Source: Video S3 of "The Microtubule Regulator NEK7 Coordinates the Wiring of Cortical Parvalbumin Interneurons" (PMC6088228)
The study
The authors look for genes expressed differently in cortical interneurons and pyramidal cells during wiring, and test what one of them, the kinase Nek7, does in interneuron axons.

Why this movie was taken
It belongs to a set comparing control shRNA, Nek7 shRNA, and Nek7 shRNA plus shRNA-resistant full-length NEK7 (mNek7); this should be the last condition. It shows an axonal growth cone of a cultured Nkx2-1Cre mouse cortical interneuron, transfected at 4 days in vitro and filmed at 7. Gray is EB3-YFP, which binds growing microtubule plus ends and appears as moving bright spots (comets). The red line is the authors' track of a comet's path. Single panel, confocal Z projections; stacks were taken every 2 s for 2 min, but this file has only 13 frames, so it is probably an excerpt. No clock or scale bar is visible.

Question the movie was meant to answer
How do EB3 comets move in a growth cone given both Nek7 shRNA and shRNA-resistant NEK7, and how fast?

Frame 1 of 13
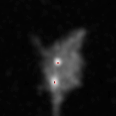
The axon of this interneuron ends in a growth cone, the motile tip that steers by coupling actin-driven protrusion at its edge to microtubules advancing from the shaft. In axons generally, most microtubules point plus end outward. Their growing ends carry a GTP-tubulin cap that EB3 recognises and leaves as the lattice matures behind it, so an EB3-YFP comet marks a microtubule that is polymerising, and its speed reports the growth rate. NEK7 is a kinase known from other work to act on microtubules, partly through the motor Eg5. If this is indeed the rescue condition, the test is whether shRNA-resistant NEK7 restores comet behaviour after knockdown; this movie alone, without its controls, cannot settle that.

At this moment the growth cone is spread, with unbound EB3-YFP filling a broad body and two forward extensions, one broad and one thin, that are probably actin-supported. Two bright EB3 accumulations stand out, one at the neck where the shaft opens into the cone and one in the central region, suggesting at least two microtubules growing there. The authors have begun a track on each. No comparably bright comet occupies either extension. Direction and speed cannot be read from a single frame, though growth toward the leading edge is expected.

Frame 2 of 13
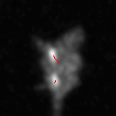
The microtubule in the central region is polymerising outward. Its EB3 comet has advanced toward the base of the thin extension, and the track lengthens the same way, fitting the expected plus-end-out orientation. The comet has also changed from round to elongated along its path. EB3 stays bound until the new lattice matures, so faster growth leaves a longer cap; this microtubule may have just sped up, though movement during the Z stack or a second overlapping plus end could also stretch the signal.

The comet at the neck has shifted forward only slightly, so neighbouring plus ends in one cone are advancing unequally, perhaps because that microtubule is growing slowly or is briefly held up. Without a scale, only relative speed can be judged.

The broad extension has become blunter and a faint side process near the neck is clearer, probably from actin remodelling, as no bright comet has entered either. One step says nothing yet about rescue by NEK7.

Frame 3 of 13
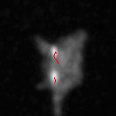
The leading microtubule is still growing but has slowed near the front of the cone: its EB3 comet covers clearly less ground than in the last step and has shortened, as expected if slower polymerisation leaves a smaller cap. It now sits at the cleft between the two extensions, where membrane or actin flowing rearward probably opposes it, although a single step could also be a chance fluctuation in growth. The track bends slightly away from the thin extension, but parts of the cone's edge shifted the same way, so the bend need not be a turn by the microtubule.

The microtubule near the neck has sped up. Its comet advanced at least twice as far as in the last step, which favours the brief hold-up or slow start I suggested over steady, slow growth. Meanwhile the thin extension has broadened and the broad one has become more pointed, still without a bright comet in either, consistent with actin-led reshaping.

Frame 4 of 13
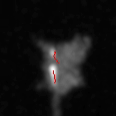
The leading microtubule has probably stopped growing at the base of the thin extension. Its EB3 comet has dimmed sharply and made no headway, as expected when polymerisation pauses and the GTP cap matures away. Bleaching is unlikely because the neighbouring comet brightened. The remnant sits slightly farther back, which could reflect actin retrograde flow carrying the microtubule or the front itself shifting. EB3 loss alone cannot separate a pause from catastrophe, since a shrinking lattice is unmarked.

The microtubule from the neck has meanwhile sped up again as it enters the central region. Its comet covers well over the last step's distance, approaching twice as much, and stretches into a long tail, consistent with a longer cap. The acceleration begun in the last step is therefore continuing. The small hook at the end of the lead track has vanished, so it probably recorded no real turn.

The broad extension now ends in two points and the flank below it has drawn in, probably actin-driven, with no bright comet there.

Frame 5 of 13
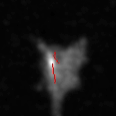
The second microtubule keeps polymerising toward the base of the thin extension. Its EB3 comet has advanced farther than in the last step, so growth has quickened over every step since the start and is now the fastest seen in this microtubule. A run-up of this kind could mean it is moving along a favourable path, but successive growth steps also vary by chance. The comet has tilted to follow the side of the cone that leads into that extension. It may be following the earlier microtubule or an actin bundle, but neither is labelled.

The first microtubule has not resumed clear growth: its track has not lengthened, and only a weak streak remains ahead of the second comet, slightly rearward of the earlier remnant. This supports a stop, still without separating pause from catastrophe. The streak could also be the second comet's blurred front. The thin extension is slightly brighter near its base, but without a distinct comet this may just be thicker cytoplasm.

The broad extension has lost its double tip, and the edge between the extensions has drawn back, probably through actin retraction, while growth continues on the opposite side.

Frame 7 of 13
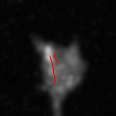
The second microtubule kept growing to the base of the thin extension, then slowed sharply. Its EB3 comet first advanced substantially while dimming and trailing a long tail; then its front barely moved while the tail closed up behind it, and the track lengthened little. Dimming followed by a shortening tail fits a cap that is no longer renewed quickly while older lattice matures. In other cultured cells EB3 stays on new lattice for only about 2 s (PMC8606533), so a slowdown could show within a frame or two. The first microtubule also stalled near here, so the actin-rich front may impede plus ends, though two cases could be chance. The comet has merged with the earlier streak, so renewed EB3 binding on the first microtubule could contribute and the two can no longer be separated.

Fainter EB3 patches have appeared beside the track, at the neck and on the opposite flank. They could be newly growing or rescued plus ends, but they barely exceed the mottling seen in the cytoplasm earlier, and one frame gives neither direction nor persistence.

The broad extension has narrowed while the flank below has filled out, showing that remodelling continues without a bright comet there.

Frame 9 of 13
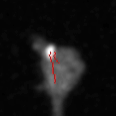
EB3 has built up again at the base of the thin extension while the plus end makes little net headway. The signal first brightened at its rear without lengthening the track, then condensed into an intense, rounded spot that took one short forward step. It holds about half as much EB3 again as when the comet slowed, but roughly what the second comet carried during its fast run, so one microtubule could account for the amount. The mismatch is with progress: a full-sized cap would normally mean fast growth. Polymerisation may have resumed but be offset by retrograde flow, buckling or growth along the depth axis, which a projection hides; alternatively, several smaller plus ends have gathered here. In other growth cones, many peripheral microtubules are carried rearward with actin (PMC6225807), and in other cultured cells comet length follows speed only loosely (PMC8606533). The earlier dimming was therefore not a lasting stop at this site, though which microtubule recovered is unclear.

The fainter patches at the neck and opposite flank did not persist as comets, weakening my suggestion of new plus ends there.

The broad extension has withdrawn into a rounded shoulder, probably through actin disassembly or contraction. It never held a bright comet, consistent with poor microtubule support, but the thin extension remains without a clear comet inside it either.

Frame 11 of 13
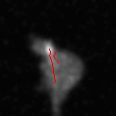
At least one microtubule is still polymerising, but only slowly, and its plus end is edging forward where the base of the thin extension meets the front of the cone. The EB3 signal first shrank and stretched along its path while the track hardly lengthened, then took one short step forward while dimming further. Loss of EB3 alongside slight forward movement fits a large cap running down on a microtubule held near the front, or several plus ends of which some lost their caps; a cap that had pointed along the depth axis and then tilted into the plane would also look longer. Net progress has now been small for several frames, so the hold-up at this site is longer than it first appeared.

The shoulder beside the comet has also drawn back, so part of its apparent advance comes from the cone reshaping around it. Meanwhile the extension has broadened and brightened, mostly as diffuse EB3-YFP, suggesting cytoplasm is filling it as the front narrows behind.

Elsewhere in the cone, faint EB3-YFP patches shift from frame to frame, but they look like uneven cytoplasm and none shows a convincing comet run.

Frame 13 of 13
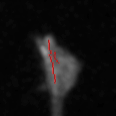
The tracked microtubule probably grew on to the leading edge and lost most of its EB3 cap there. Its track lengthened in two similar steps, faster than during the stall but slower than in the central region, while EB3 dimmed and spread until only a faint haze remained at its end. A pause, a catastrophe or movement out of the stack could each explain this. The front bulged forward with it, by more than half the distance the track gained, so much of the advance may be protrusion carrying the plus end forward.

A cleft now separates the thin extension from the blunt process holding the track, so the swollen front has divided into two. The brightest EB3 left is an elongated, untracked patch at the thin extension's base, beside and behind the track's end. It may be another plus end, or EB3 from the same bright group displaced sideways as the front split; one frame cannot show growth, and it makes the identity of the last tracked point less certain.

The rest of the cone has narrowed. These few unscaled, uneven runs show active polymerisation, but not whether NEK7 restored its speed.

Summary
In this growth cone, EB3-YFP marks microtubule plus ends while they polymerise, and a separate, unlabelled actin system probably reshapes the edge. The file has no clock; if frames are consecutive at 2 s, it spans about 24 s.

Two microtubules grew outward along the same side of the cone. The first crossed the central region in frames 1–3 (0–4 s), then lost most of its EB3 near the front in frame 4 (6 s), by pause or catastrophe. The second started at the neck, quickened step by step to frame 5 (8 s) and slowed near the same place by frame 7 (12 s). It made little headway until frame 11 (20 s), although EB3 there built up in frame 9 (16 s) to about the level of the earlier fast comet. A faster advance into a new blunt process followed, and by frame 13 (24 s) only a faint haze of EB3 remained at the track's end. Meanwhile the broad extension, which never held a bright comet, withdrew and the cone narrowed.

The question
Partly. If this is the rescue condition, EB3 comets moved from the neck toward the leading edge, fitting plus-end-out microtubules, and growth was uneven. The first run covered roughly a quarter of the cone's length (frames 1–3). The second crossed most of the cone, but its average advance per frame fell by roughly 45% after frame 5, with a stall in frames 7–11 at about 30% of its early rate and a late faster advance (frames 11–13). Comets in both sister movies also advanced in uneven steps, so unevenness alone does not identify the condition. Without a scale bar or confirmed interval, absolute speed cannot be given. Two tracks in one cone of inferred identity cannot show whether NEK7 restored comet behaviour; that needs many cells and both controls. In hippocampal neurons, Nek7 depletion did not change axonal comet number or polarity (PMC5997995), so speed and persistence should be compared in interneurons themselves.

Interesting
1. Both microtubules faltered near the same front site, and EB3 then accumulated there with little headway (frames 4, 7, 9). Actin flow may resist plus ends locally, or a capture site may hold them; in other growth cones many peripheral microtubules move rearward with actin (PMC6225807). Confidence is low to moderate, since two stalls could be chance. Test by imaging EB3 with labelled actin and tubulin, and by slowing retrograde flow with blebbistatin.

2. The comet-poor broad extension shrank mostly in frames 5–9, while the thin extension filled out and a blunt process formed later where EB3 had gathered (frames 11–13). Microtubules may stabilise or promote protrusion, or may simply follow actin. In cultured human neurons, light-inactivating EB1 caused neurite retraction, and local inactivation turned some growth cones away (PMC9917429), so a causal role is plausible. Confidence is low here, because order does not show cause. Test by measuring comet arrival against edge movement in many cones, and by inactivating EB1 locally on one side of these interneuron cones.

3. An elongated, untracked EB3 patch ended up at the thin extension's base, separated by a cleft from the tracked process (frame 13). Separate plus ends may have taken competing branches, or one EB3 group may have been displaced as the front split. Confidence is low, from one frame. Test with longer, faster volumetric imaging of EB3 and single microtubules.

